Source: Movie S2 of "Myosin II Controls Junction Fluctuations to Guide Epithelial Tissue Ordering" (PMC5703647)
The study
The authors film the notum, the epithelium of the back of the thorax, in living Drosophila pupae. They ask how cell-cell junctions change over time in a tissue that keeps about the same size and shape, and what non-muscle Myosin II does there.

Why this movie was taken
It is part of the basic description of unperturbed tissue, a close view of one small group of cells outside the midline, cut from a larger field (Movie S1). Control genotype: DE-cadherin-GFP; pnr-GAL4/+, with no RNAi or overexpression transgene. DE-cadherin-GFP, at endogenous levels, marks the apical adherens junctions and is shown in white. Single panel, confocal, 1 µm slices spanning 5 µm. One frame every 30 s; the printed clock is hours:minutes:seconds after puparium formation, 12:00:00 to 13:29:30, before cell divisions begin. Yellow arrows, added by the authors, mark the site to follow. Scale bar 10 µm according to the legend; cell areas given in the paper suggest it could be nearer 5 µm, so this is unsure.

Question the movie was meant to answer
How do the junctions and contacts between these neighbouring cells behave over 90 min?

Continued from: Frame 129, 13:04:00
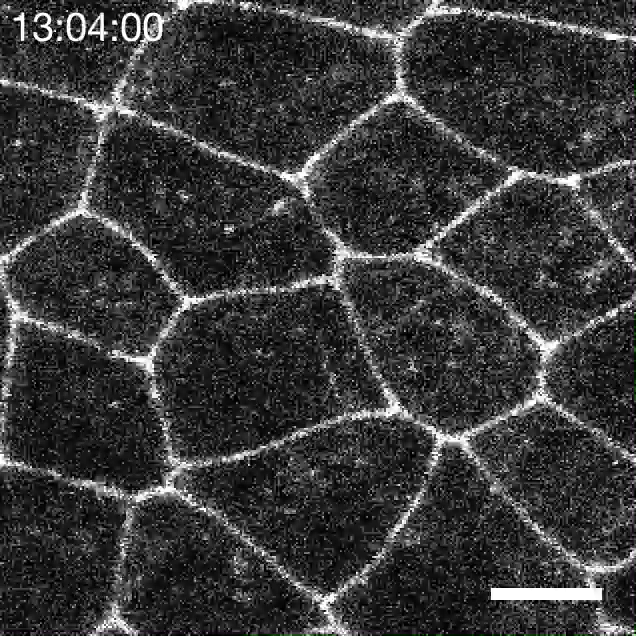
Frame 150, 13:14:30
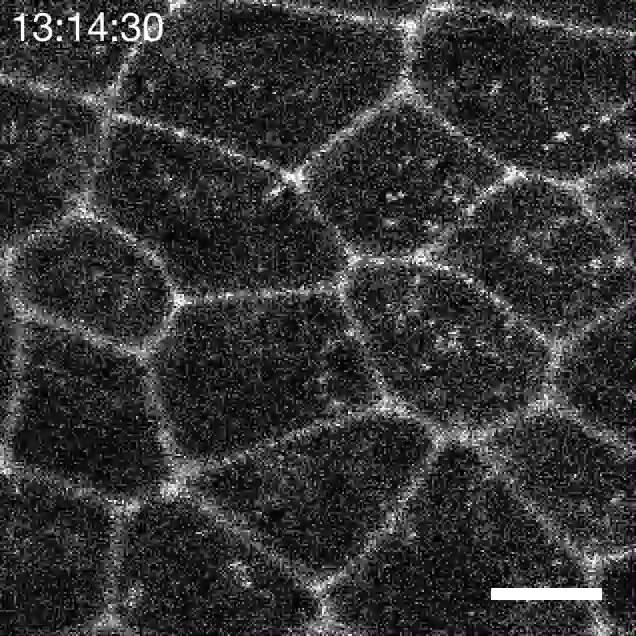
The neighbour exchange is now a stable arrangement: the upper-left and lower-right cells keep their new DE-cadherin contact for another ten minutes, at nearly constant length. As with the old contact, its position still shifts. Both its vertices move into the lower-right cell, so the upper-left cell's borders with the upper and lower-left cells lengthen by roughly a sixth and a tenth, while the lower-right cell's borders with those two neighbours shorten by about a tenth or more. Unequal pull from these borders probably displaces the contact without stretching it.

The exchange at the upper-left cell's far corner does not hold in the same way. Its very short new contact shrinks again, and by about 13:12 to 13:14:30 the four cells there meet once more at nearly one point.

The contact beneath the lower-right cell reopens further, gaining half or more between its original partners, and the new contact at the lower cell's far tip also grows. The contact between the four-sided and lower cells shortens by perhaps a third late on but stays open, although blur makes its vertices harder to separate. The lower-right cell's bowed right border and the rounder small left cell again suggest changing tension or pressure; the softer late outlines reflect focus.

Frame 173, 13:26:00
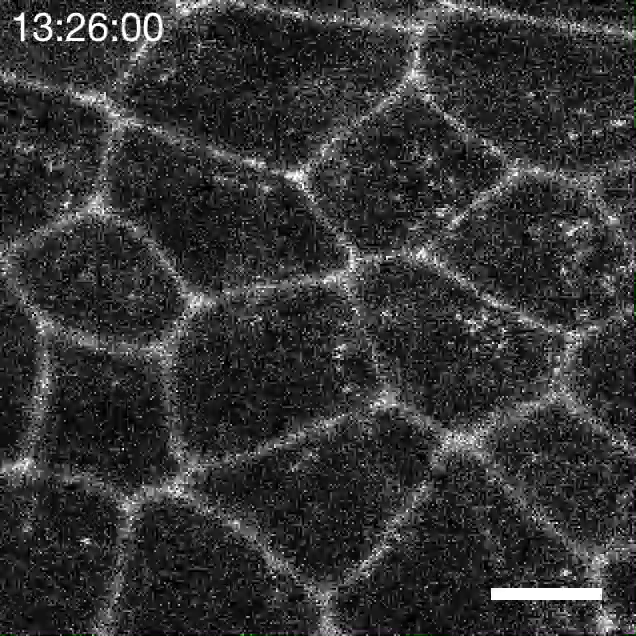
The new contact between the upper-left and lower-right cells now shortens, so the neighbour exchange is less settled than I judged at 13:14:30. The contact holds, perhaps lengthening slightly, until about 13:22, then loses a third to a half, mostly by 13:24. Soft late focus makes the figure unsure, but the vertices still look separate, so the old neighbours have not been restored. The upper-left cell's border with the lower-left cell shortens by about a tenth. Junctional tension has probably risen, or pull from the ends has eased.

At the upper-left cell's far corner the earlier exchange reverses. By about 13:17 the large cell above and the leftmost cell touch again, and their contact lengthens further. This small T1 lasted some twenty minutes, so exchanges here are not always permanent.

The contact beneath the lower-right cell gives back about a third of its length, still between its original partners, while the one between the four-sided and lower cells stays short but open. The lower-right cell's bowed border with its right-hand neighbour straightens, and the small left cell bulges again into the four-sided cell. Such reversals fit fluctuating tension or pressure. DE-cadherin belts remain continuous, and the contact at the lower cell's far tip persists.

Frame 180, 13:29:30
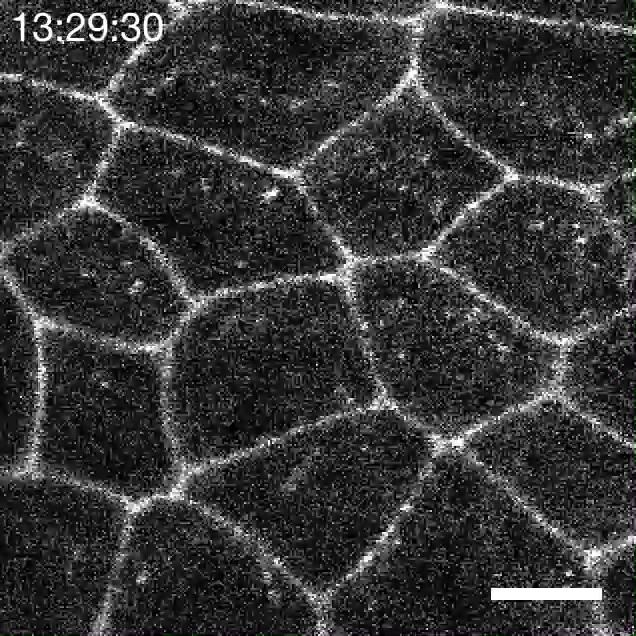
The exchanged neighbours end the movie still joined by a very short contact, neither elongating nor returning to the old arrangement. As focus sharpens, DE-cadherin still links the upper-left and lower-right cells across two closely spaced vertices. The contact remains about as short as at 13:26:00, so its recent loss was not simply blur. The border between the upper and lower-right cells gains up to about a tenth late, probably as their shared vertex slides outward.

The other arrangements also persist. The four-sided and lower cells keep their short contact, with both vertices distinct in the sharper final view, and the large cell above stays in touch with the leftmost cell. The contact beneath the lower-right cell roughly holds its length or shrinks slightly. The small left cell's bulge eases slightly.

The arrowed exchange has lasted at least 36 minutes but remains potentially reversible, as the corner exchange that came undone shows. Over 90 minutes, short junctions repeatedly shrank, paused, reopened or switched partners within an otherwise intact sheet, consistent with fluctuating tension rather than steady, directed rearrangement. Myosin II's part cannot be tested here.

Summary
The notum epithelium is held together by a continuous DE-cadherin belt. From other epithelia, junction length is known to reflect a balance of actomyosin tension, adhesion and pull from neighbours. At 12:00:00 the upper and lower-left cells shared a very short contact. It lengthened and shortened for about 20 minutes, then closed by about 12:24. The four cells met at one vertex, which slid and only slowly leaned toward the other side. By about 12:48 the upper-left and lower-right cells probably touched, and by 12:53:30 their contact was distinct, completing a T1 transition. It grew until about 13:02, held to about 13:22, then shortened, and was still just resolved at 13:29:30.

Three other sites changed partners. The lower-left cell lost the cell left of the lower cell by about 12:09:30, and by 12:13 to 12:14 the four-sided and lower cells touched instead; that contact shrank almost to a point around 12:19 to 12:24, then lengthened and stayed open. At the lower cell's far tip, the flanking cells gained a contact from about 12:46, which the wider view of the same tissue also shows. At the upper-left cell's far corner, an exchange formed around 12:51 and was undone by about 13:17. The contact beneath the lower-right cell nearly closed, then reopened with its original partners.

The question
The movie answers partly, but clearly for this group: short contacts fluctuate in length, and some switch partners, while adhesion stays continuous and most longer junctions keep their partners. The arrowed exchange shows this best: old contact at 12:00:00 and 12:19:00, shared vertex at 12:28:00, new contact at 12:57:30, very short at 13:29:30. Changes go both ways, which argues against steady, directed rearrangement here. The arrowed exchange did not reverse within the movie, so its permanence is unknown. One small patch cannot show how common such events are, and the shortest contacts are near the blur limit. Without Myosin II labelling or perturbation, the movie cannot establish what drives the fluctuations.

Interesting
1. The upper-left cell's far corner exchanged neighbours and then reversed. The large cell above touches the leftmost cell until about 12:40, the four cells meet near a point for some ten minutes, the upper-left cell and the cell above the leftmost one are joined from about 12:51 to 13:11, and the original pair touches again from about 13:17. Exchanges are thus locally reversible. I am fairly sure, since the contacts change side in many consecutive frames, but the intermediate contact is only about one to two belt widths long; finer imaging would test it.

2. The arrowed vertex took nearly half an hour to open clearly, whereas the exchange between the four-sided and lower cells crossed in about five minutes. Closing and opening may be separate steps, with opening limited by tension or new adhesion. In the pupal wing, PTEN clears Rho kinase and Myosin II from junctions that elongate after an exchange [PMC8572004], and fourfold vertices are known to be transiently stable and to hinder exchanges [PMC11500814]. The stall is fairly certain, its cause here a guess. Myosin II and actin imaging, or laser cuts of the vertex's arms, could test it.

3. The small left cell bulged repeatedly into the four-sided cell (around 12:14, 12:34, 12:48 and 13:26). Pulses of apical contraction or pressure changes could cause this. The recurrence is fairly sure, but no regular rhythm is established. Apical area tracking with medial Myosin II imaging could distinguish them.

